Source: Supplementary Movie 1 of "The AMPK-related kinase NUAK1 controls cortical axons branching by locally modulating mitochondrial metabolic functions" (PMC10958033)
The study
The authors work on mouse cortical pyramidal neurons and ask how the position and function of mitochondria, and the kinase NUAK1, relate to axon branching. Progenitors are electroporated with plasmids in E15.5 embryonic heads, then the cortices are dissociated and the neurons grown on coated glass for several days.

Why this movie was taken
It is part of the basic description of mitochondria in living axons, from long time-lapse imaging at 37 °C. No drug or laser treatment is described for this movie. It is a single panel showing a stretch of axon. Green is mVenus, a fluorescent protein used to show the shape of the axon; red is mito-DsRed, which marks mitochondria. Red spots report where mitochondria are, not how active they are. The movie has 181 frames covering 3 h 55 min of real time, so about 1.3 min per frame if evenly spaced. No clock or scale bar is visible in the first and last frames.

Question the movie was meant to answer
Where are mitochondria along the axon over time, and how do their positions and movements relate in time to any changes in the shape of the axon?

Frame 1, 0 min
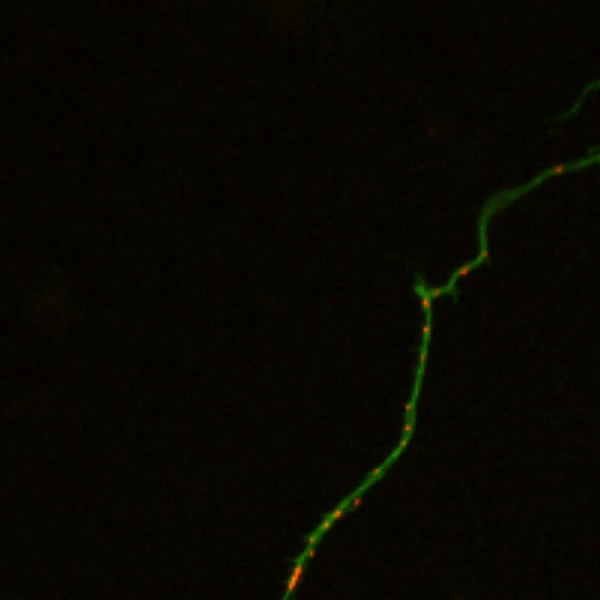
This axon of a cortical pyramidal neuron is a thin, microtubule-filled cable that must support growth far from its cell body. Kinesin motors carry mitochondria outward and dynein carries them back, while anchoring proteins such as syntaphilin hold many in place, where they supply ATP and buffer calcium. Collateral branches are known to begin as actin-rich filopodia on the shaft. Most retract; a few are invaded by microtubules and stabilise. In cortical axons, NUAK1 promotes branching partly by immobilising mitochondria, so the movie can test whether a stationary mitochondrion precedes a protrusion, arrives after it, or is unrelated.

At the start, mito-DsRed shows mostly short, separate mitochondria, as is typical of cortical axons. They are spaced unevenly: closer together along one end of the stretch, where one signal is longer (a long mitochondrion or several touching), and sparse toward the other, where the axon widens into a faint, flattened region without visible mitochondria. The shaft already bears protrusions. The largest is a stubby outgrowth with a faint, wispy tip at the sharp bend, with a mitochondrion just beside its base but none visible inside; a smaller spur sits nearby, and fine filopodia dot the shaft. One frame cannot show which mitochondria are anchored, which protrusions will last, or which way the cell body lies.

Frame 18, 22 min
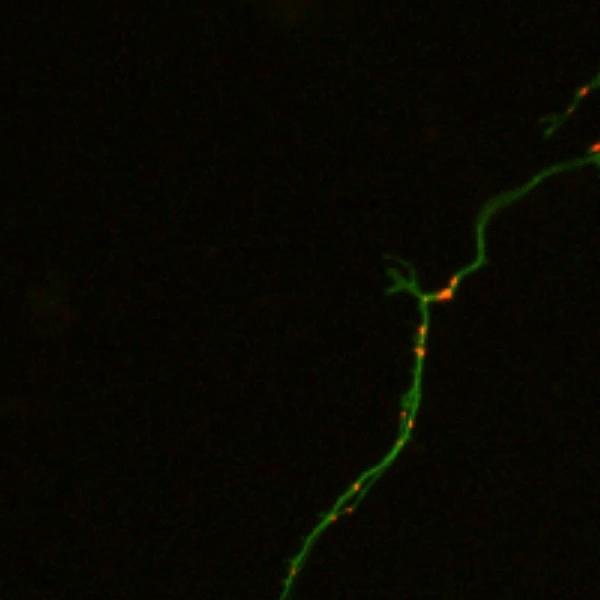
For most of this interval the axon is stable: most mitochondria stay near their starting positions, probably anchored, while a few move. One runs through the widened region, reaches the bend between it and the outgrowth by 18 min, and joins the mitochondrion beside the outgrowth by 20 min. The long signal leaves the opposite end in the same direction along the axon.

The axon then gathers mitochondria at the outgrowth before it extends. At 21 min mito-DsRed signal around its base has nearly doubled, with a mitochondrion at its very root, while signal in the lower shaft hardly changes, so this is local recruitment rather than general brightening. The outgrowth is still a stub; only at 22 min is it a forked protrusion, roughly 40% longer. Mitochondria jump across the field at both steps, so recording probably paused before and after 21 min; the order is readable, the growth rate is not. No mitochondria are visible inside the fork, so its early extension, probably actin-driven, apparently did not need one within; those at the base could supply ATP. The neighbouring neurite gains mitochondria and a splayed tip, and the small spur is no longer distinct.

A thin process beside the lower shaft, holding a mitochondrion, is now clearer. It may be a collateral or another neurite.

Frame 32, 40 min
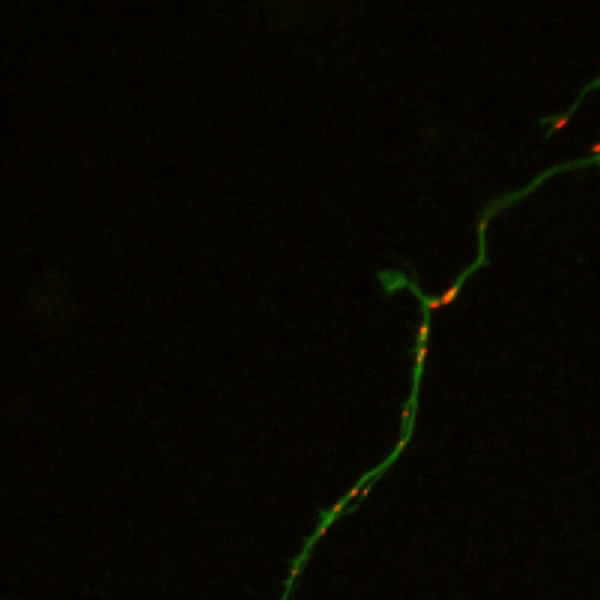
The forked protrusion matures into something resembling a small growth cone: by 29 min its separate fingers have given way to a broad tip on a thin stalk, still present at 40 min. Branched actin probably fills the veil between the filopodia, though mVenus shows only shape. The protrusion mainly reorganises, lengthening by about 20%. Still no mitochondrion is visible inside, while the cluster beside its base persists and from about 30 min part of it sits nearer the junction.

The cluster is fed by transport. A mitochondrion reaches the bend next to the widened region at 33 min, leaves it by 36 min and merges with the cluster by 38 min, while another, blurred one stops just beyond the bend. This fits local support from a pool that passing mitochondria join, without proving that the pool drives growth.

Transport also continues past parked mitochondria elsewhere. One in the lower shaft moves away from the junction, reaches another near the curve by 29 min, passes it, then joins a third by about 38 min. This slow, interrupted travel suggests repeated pauses. Late on, a mitochondrion in the thin side process shifts the opposite way. A swelling on the shaft near that curve subsides, so not every outgrowth persists. In the neighbouring neurite, mitochondrial signal gathers at the base of the splayed tip.

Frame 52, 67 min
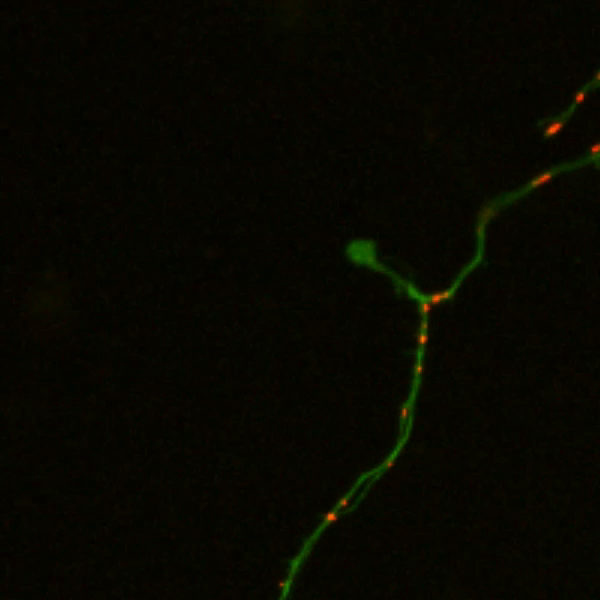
The protrusion now looks more like a young branch. From 40 to 63 min it lengthens only slightly while its broad tip changes shape, probably through local actin turnover. By 67 min it is about half as long again, with a compact, rounded tip on a thin stalk and small projections near its base. Microtubules may have entered the stalk, but no label shows them, and still no mitochondrion is visible inside.

The basal pool meanwhile disperses in both directions. One mitochondrion rounds the junction at 44–46 min and joins the next one down the lower shaft by 48 min; a smaller one moves toward the bend from 47 min; at about 60 min another apparently leaves and is beyond the bend, near the widened region, by 61 min. The junction itself is empty from about 51 min, with mitochondria remaining a short way off on either side. Thus the protrusion persists while its base is depleted. At 67 min mitochondria again occupy the junction, but others simultaneously appear in the previously sparse stretch and the neighbouring neurite, suggesting another recording gap (65–67 min) that hides whether return or elongation came first.

A filopodial tuft on the lower shaft is lost by 44 min, unlike the surviving protrusion.

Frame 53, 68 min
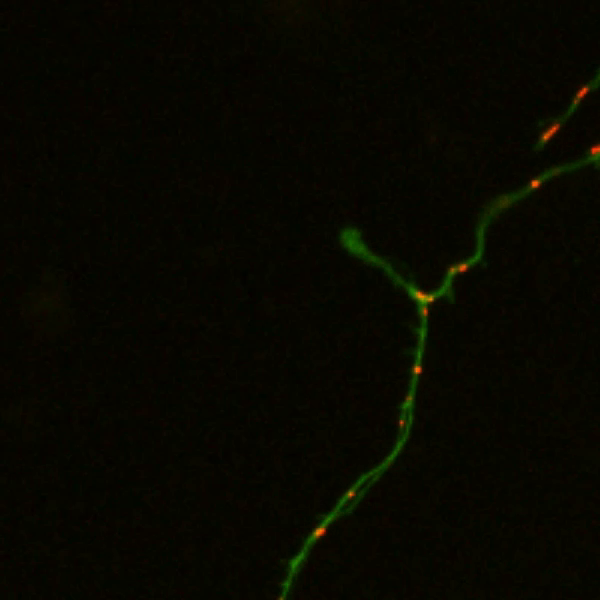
The young branch keeps its new length, perhaps extending slightly, while its rounded tip shrinks and its stalk becomes smoother. The tip is probably remodelling its actin and membrane as the shaft behind it consolidates, though mVenus cannot show whether microtubules are involved.

Mitochondrial signal now curves across the junction into the mouth of the branch, its closest approach so far. The stalk beyond still has none, so this could be a first step toward entry or just a pause at the fork. With the branch already long, any entry would follow outgrowth rather than start it.

The axon between junction and bend has changed course, with mitochondria at the new kink and a small spur near its former path, perhaps a remaining adhesion or a new filopodium. Fine filopodia also appear below the junction. Mitochondria shift throughout the axon and neighbouring neurite, so more time may have passed than the label implies; individual identities and speeds are uncertain.

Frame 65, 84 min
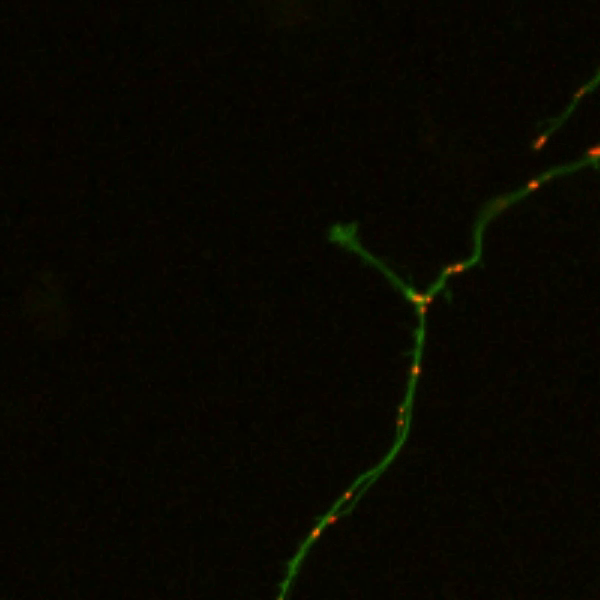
The young branch is rebuilding its growth cone while the mitochondria at its base stay parked. Its rounded tip flattens and broadens from about 76 min, with small horn-like projections by 84 min, and moves slightly outward on a thinner, straighter stalk. This probably reflects renewed actin-driven spreading, possibly with tip traction pulling the stalk taut.

The junction cluster barely moves for 16 min. Mitochondria remain at the branch mouth, but none enter the stalk, so their earlier approach now looks more like docking at the fork than the start of entry. Whether they are anchored or just paused, and whether they power the tip, is not shown.

The axon between junction and kink straightens, leaving its spur behind as a faint remnant, which favours a releasing adhesion over a new filopodium.

Elsewhere, transport continues: a separate mitochondrion appears near the thin side process at 78 min, then shifts toward the lower shaft and pauses. In the neighbouring neurite, the long terminal signal shortens by 70 min, probably by separation or departure of part of it.

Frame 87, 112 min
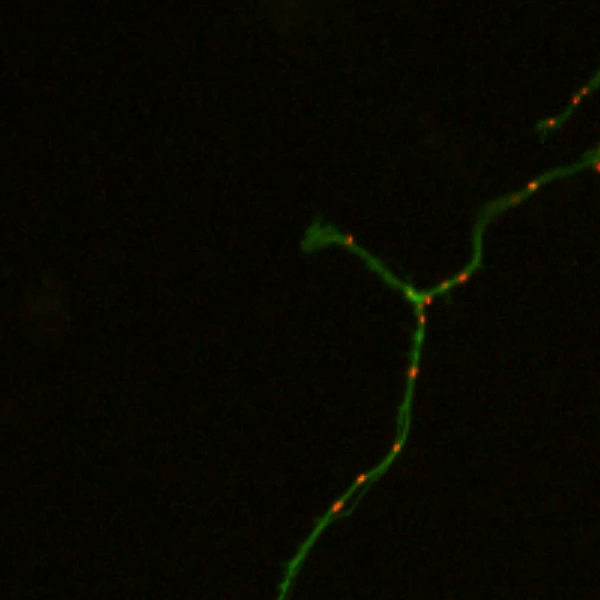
A mitochondrion is now inside the young branch for the first time, and its approach can be partly followed. From 93 min one runs in along the sparse stretch, pauses by a parked mitochondrion, crosses the widened region, reaches the bend by 103 min, passes the mitochondria parked between bend and junction, and joins the junction cluster by 107 min. At 110–111 min that cluster stretches into the branch mouth and a distinct mitochondrion appears there. At 112 min one sits in the stalk just behind the growth cone, and the bright signal at the mouth has faded. The entrant was therefore probably the new arrival passing through or a docked mitochondrion setting off after it came, making my "docking rather than entry" reading too firm. Kinesin-driven transport is likely and would imply microtubules in the stalk, as in other mouse neurons, where microtubules enter preformed branches and compact mitochondria accumulate there [PMC8916118]; neither motors nor microtubules are labelled here.

The branch therefore formed and persisted before housing a mitochondrion. It lengthens by about 12%, with a broader growth cone, in the single step from 111 to 112 min. Mitochondria in the lower shaft and neighbouring neurite jump at that step too, so a recording gap hides whether arrival or advance came first. The mitochondrion could supply ATP or buffer calcium near the tip, but its activity is not shown.

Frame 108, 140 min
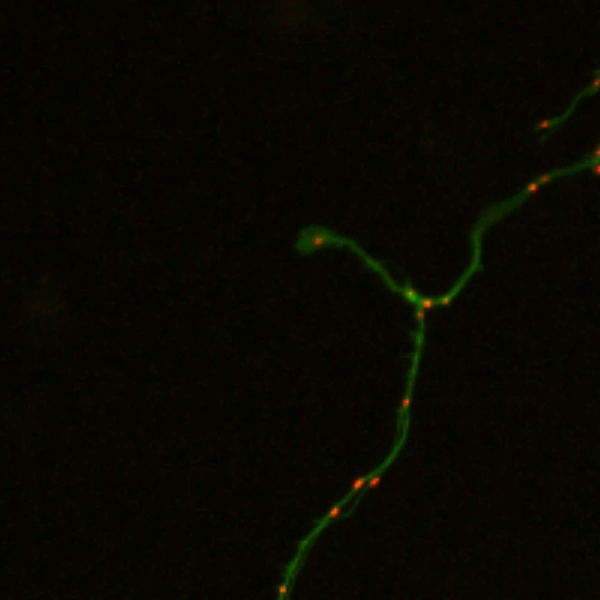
The young branch now holds a mitochondrion inside its growth cone but gains no clear length from 114 to 140 min, so a mitochondrion at the tip is not enough for rapid elongation here. The resident is in the rear of the growth cone by 114 min, the move itself falling in another apparent recording gap, and then only creeps. The tip meanwhile changes from a broad fan to a compact, rounded form, probably as actin protrusion slows. Anchoring, or microtubules ending there, could explain the slowdown, but neither is labelled.

Also by 114 min the axon between junction and bend has become a smooth curve without its spur, and its mitochondria have regrouped around the fork, one at the branch mouth. They then stay parked for over 20 min. Short filopodia persist just below the fork without mitochondria at their bases.

Elsewhere transport runs in both directions. In the lower shaft one compact signal resolves into two mitochondria at 116–118 min, through fission or parting of two that touched. One travels steadily away from the fork, stopping beside another by 136–140 min, probably in the thin side process; its partner pauses nearby. The blurred mitochondrion in the widened region sets off away from the fork at 132 min, passes two parked ones and is gone by 136 min, so it departs rather than merely losing focus.

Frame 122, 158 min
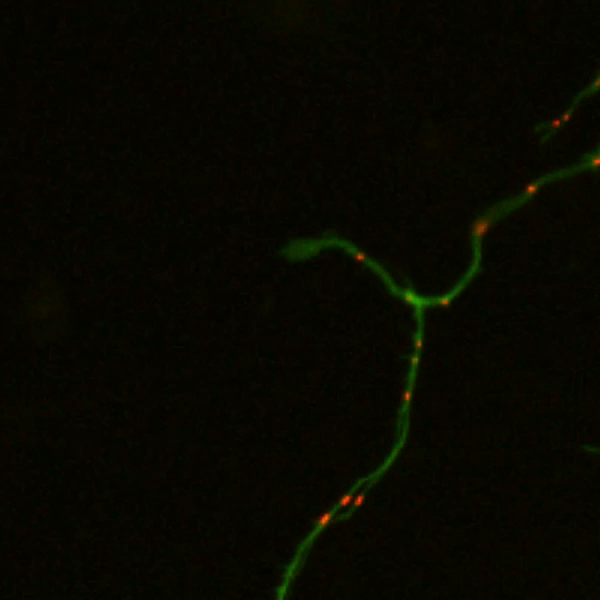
The young branch's growth cone ends this interval farther out, with its mitochondrion set back in the stalk. Through 157 min the rounded tip stalls and the resident mitochondrion edges slightly rearward. At 158 min the branch is about 13% longer with a tapered tip, the growth cone holds no mitochondrion and one lies well back in the stalk. If it is the same one, dynein probably carried it back, so residence at the tip is not permanent. The advance and the retreat fall in the same step, so it is not known whether the tip advanced with the mitochondrion still inside or already gone.

The fork's parked cluster also loosens. From about 146 min one small mitochondrion creeps from just below the fork into the filopodia-bearing shaft. By 158 min the bright junction mitochondrion has left, two small signals lie farther down, and fewer filopodia remain, so mitochondrial arrival does not visibly preserve them all.

Signal also returns near the widened region and the lower mitochondria shift together at 157–158 min, suggesting another recording gap that hides the order of these changes. In the neighbouring neurite, a mitochondrion travels tipward from 149 min, approaching the terminal one.

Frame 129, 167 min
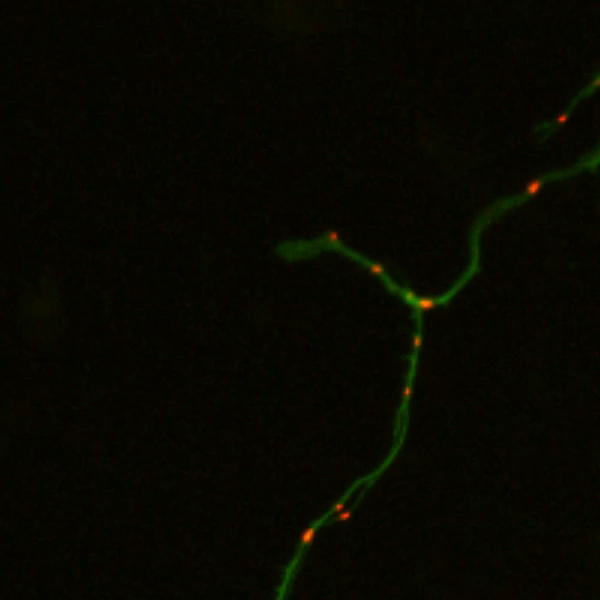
The axon delivers a second mitochondrion into the young branch, and this time its entry can be followed without a break. From 159 min the mitochondrion travels along the curve from the bend, reaches the fork by about 162 min, passes the bright mitochondrion parked there after a brief pause, occupies the branch mouth at 164 min and is partway up the stalk by 167 min. This directed travel is probably kinesin-driven along microtubules continuous with the branch, which would place the cell body beyond the widened region. Entry therefore need not draw on mitochondria that have long been docked at the fork.

The first resident, if it is the same one, is forward again just behind the growth cone by 159 min and stays there, so its earlier rearward shift was temporary. The fork and lower mitochondria also jump between 158 and 159 min, suggesting another recording gap.

The growth cone narrows from about 162 min but scarcely advances, so the new arrival has no visible immediate effect on elongation.

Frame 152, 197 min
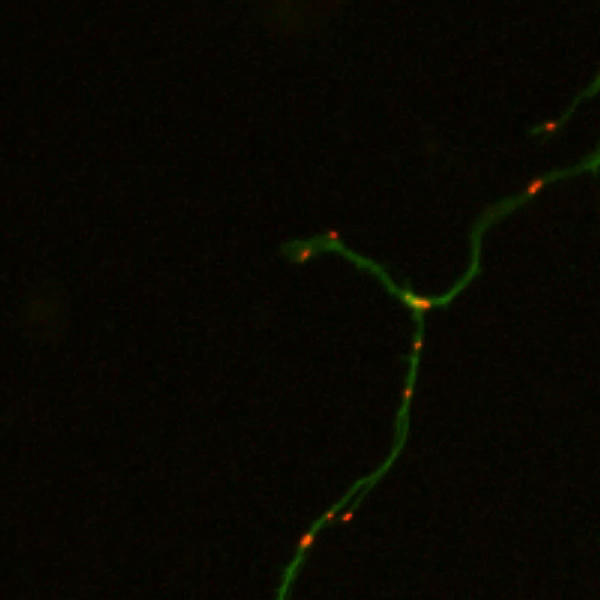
The branch completes its second delivery, and the new mitochondrion overtakes the first. It runs up the stalk to the rear of the growth cone by 172 min, passes the resident waiting there, enters the growth cone by 178 min, then slows to a creep. The resident hardly moves throughout, so tracks into the tip remain usable and something specific to that mitochondrion, probably anchoring or inactive motors, is holding it. The newcomer's slowdown could reflect microtubules ending or splaying within the growth cone, but these are unlabelled.

With two mitochondria near its tip, the growth cone still does not advance; by 197 min the branch is about 6% shorter. A second mitochondrion is thus not enough to restart elongation while the axon is being watched, but its activity is not reported, and a role in keeping the branch remains possible.

The fork cluster stays parked, edging toward the branch mouth, and the two mitochondria just below barely move. Near the side process, a small shaft mitochondrion shifts away from the fork by 172 min, then mostly stays put; at about 184 min another from farther down moves up beside it and returns by 188 min, so individual mitochondria can reverse. In the neighbouring neurite, the terminal mitochondrion moves tipward.

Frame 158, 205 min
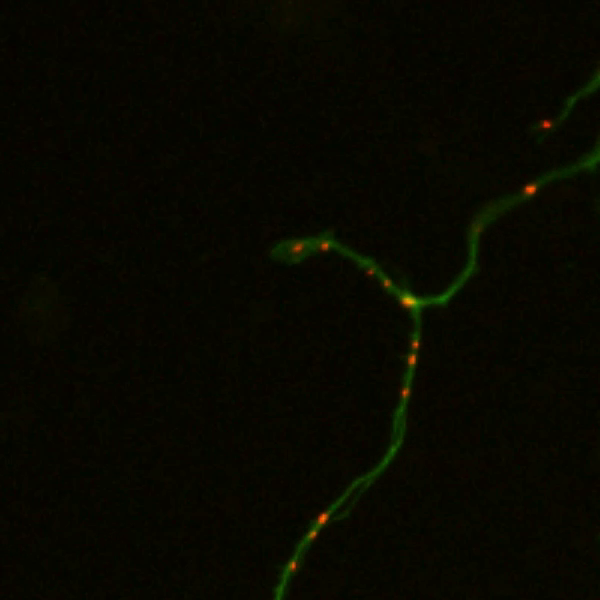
The branch is now stocked with about four mitochondria, two of them newly in its stalk. Until 204 min almost everything is parked: the fork cluster, the two mitochondria below it and both residents near the tip barely move. At 205 min the stalk holds two small mitochondria, while the long fork signal has shrunk to a compact one at the branch mouth. The cluster probably released them, perhaps by separating or dividing, but transport along the axon could also have supplied them. A further mitochondrion lies below the fork, and those in the lower shaft are rearranged, so another recording gap probably hides the routes.

The first resident remains just behind the growth cone, consistent with anchoring. The growth cone is rounder and slightly farther out, but whether this preceded the new arrivals is unresolved. The thin side process persists without its mitochondrion, so losing one does not at once cause its collapse.

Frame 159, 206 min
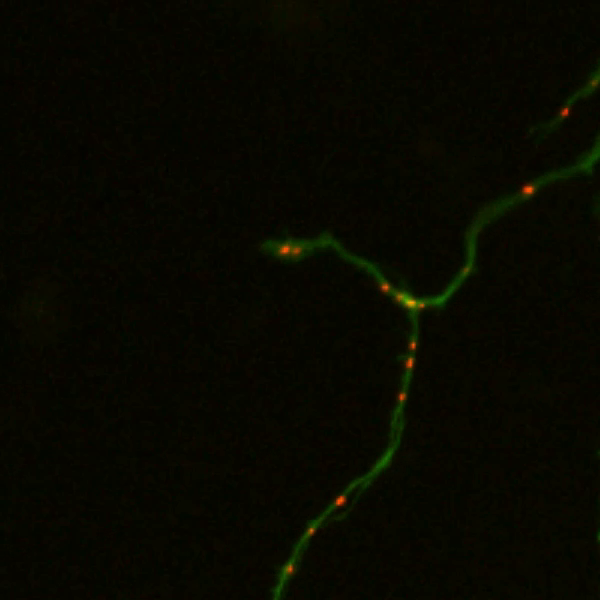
The branch's growth cone now appears to hold both residents. The mitochondrion long held just behind it has probably moved forward, since its old site is empty and two now sit close together inside. If so, its anchoring was reversible, weakening my reading of it as fixed in place. The growth cone is narrower and tapered, with its tip only slightly farther out, so this looks more like reshaping than a growth spurt.

The stalk has emptied beyond its base, and several small mitochondria line the branch mouth and fork. The two in the stalk may have slipped back, probably by dynein, but exchange with the fork cluster is equally possible. The three below the fork hold their spacing, a short filopodium beside the middle one, consistent with anchoring.

Elsewhere a mitochondrion appears between fork and bend, a lower one lies nearer the fork, and the neighbouring neurite's terminal mitochondrion has retreated from its tip. So many simultaneous shifts suggest another recording gap, leaving order and routes unresolved.

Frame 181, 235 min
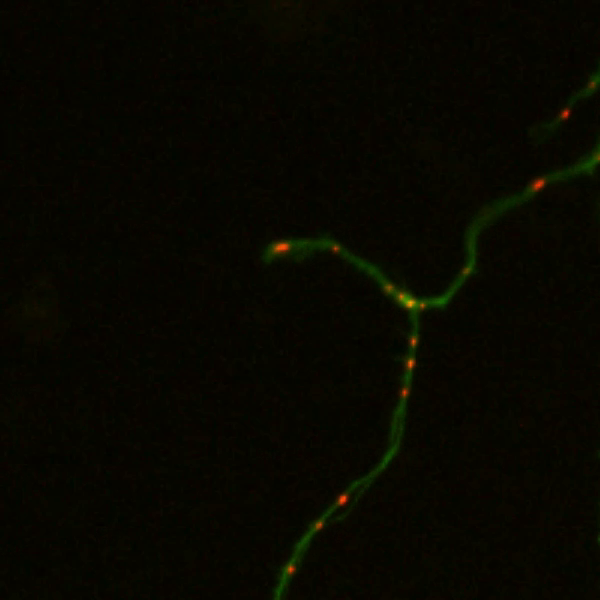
The docked pool at the fork now supplies the branch directly. The signal at the branch mouth resolves into two small mitochondria by 212 min, through fission or separation of two that were touching. One is partway up the stalk by 215 min and reaches the rear of the growth cone by 221 min, then parks, while its partner stays at the mouth. Kinesin probably drove this run. The branch can therefore draw on both passing and docked mitochondria.

The two residents in the growth cone drift apart by 226 min, then form one longer signal at 235 min; fusion or simple overlap would look alike. As the new mitochondrion arrives, the growth cone narrows and pushes out a slender tip, lengthening the branch by about 6% at 223 min, but this is withdrawn by about 227 min. The delivery thus coincides with a brief extension and brings no lasting elongation; one coincidence cannot show a link.

The rest of the fork cluster and the trio below stay essentially parked, and one lower mitochondrion creeps slowly toward the fork. Overall, mitochondria lay near the branch base early and entered only after it had formed; whether they helped maintain it is untested here.

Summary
The axon works as a two-way transport track with parking sites: probably microtubule motors carry mitochondria, anchoring holds many near the fork, and actin remodels protrusions; none of this machinery is labelled. At 0 min a stubby outgrowth has mitochondria beside its base but none visible inside. Mitochondria gather at its base by 21 min, while it is still a stub; it is a forked protrusion at 22 min and a small growth cone by 29 min. It persists while its base loses mitochondria (about 51–65 min), and by 67 min is about twice its 29-min length. A mitochondrion runs in from the widened region and joins the fork cluster at 107 min; one appears in the branch mouth at 110–111 min, in the stalk at 112 min and in the growth cone at 114 min. A second travels from the bend through the fork at 159–167 min and reaches the growth cone by 178 min. The docked pool sends another up the stalk at 212–221 min. By 235 min mitochondria lie at the tip, behind it, around the branch mouth and below the fork. The branch persists; these later deliveries bring no lasting elongation while they are watched.

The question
Partly answered. Mitochondria lie beside the outgrowth at 0 min and accumulate there at 21 min before it extends, so recruitment to the base precedes growth. None is visible inside until 111–112 min, when the branch is already long, so entry follows formation and is not required for it. The base is depleted for a time without collapse, though mitochondria stay close on either side, so continuous occupancy of the junction is not needed. The branch does not lengthen after the entry at 159–178 min, and the one at 212–221 min coincides only with a brief, withdrawn extension. The main limit is timing: nearly four fifths of the net lengthening falls at five apparent recording gaps (20–22, 65–68, 111–114, 157–159 and 204–206 min), each with a single frame inside it. True rates, and the order of entry and growth at those steps, are therefore unknown, and weak growth between them could reflect short observation or the imaging itself. With one branch and no perturbation, causation is untested.

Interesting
1. One mitochondrion overtakes another waiting behind the growth cone (171–174 min), and the waiting one probably moves later (206 min). This suggests reversible, mitochondrion-specific anchoring. The overtaking is fairly certain; the mechanism is not. In zebrafish retinal axons syntaphilins help hold growth-cone mitochondria but are dispensable for axon growth [PMC6751374]. Test by photoactivating single mitochondria with and without syntaphilin.

2. The fork both holds mitochondria and passes them on: one travels past the pool into the branch (159–167 min), another leaves the pool itself (212–221 min), and the first entry follows within minutes of a new arrival at the fork (107–111 min). Microtubule organisation there could sort the traffic, or an arrival could displace a docked mitochondrion. Docking and departure are clear; sorting and displacement are guesses. Test by imaging mitochondria with EB3 at many forks and comparing routing into each arm with chance.

3. The axon straightens between bend and fork as the branch grows, leaving a spur behind (68–84 min), then becomes a smooth curve without it (112–114 min). Growth-cone traction may pull the axon off old adhesions and redirect it. I am fairly sure of the straightening, much less of traction. Test by cutting the branch with a laser to look for recoil, or by traction-force imaging.

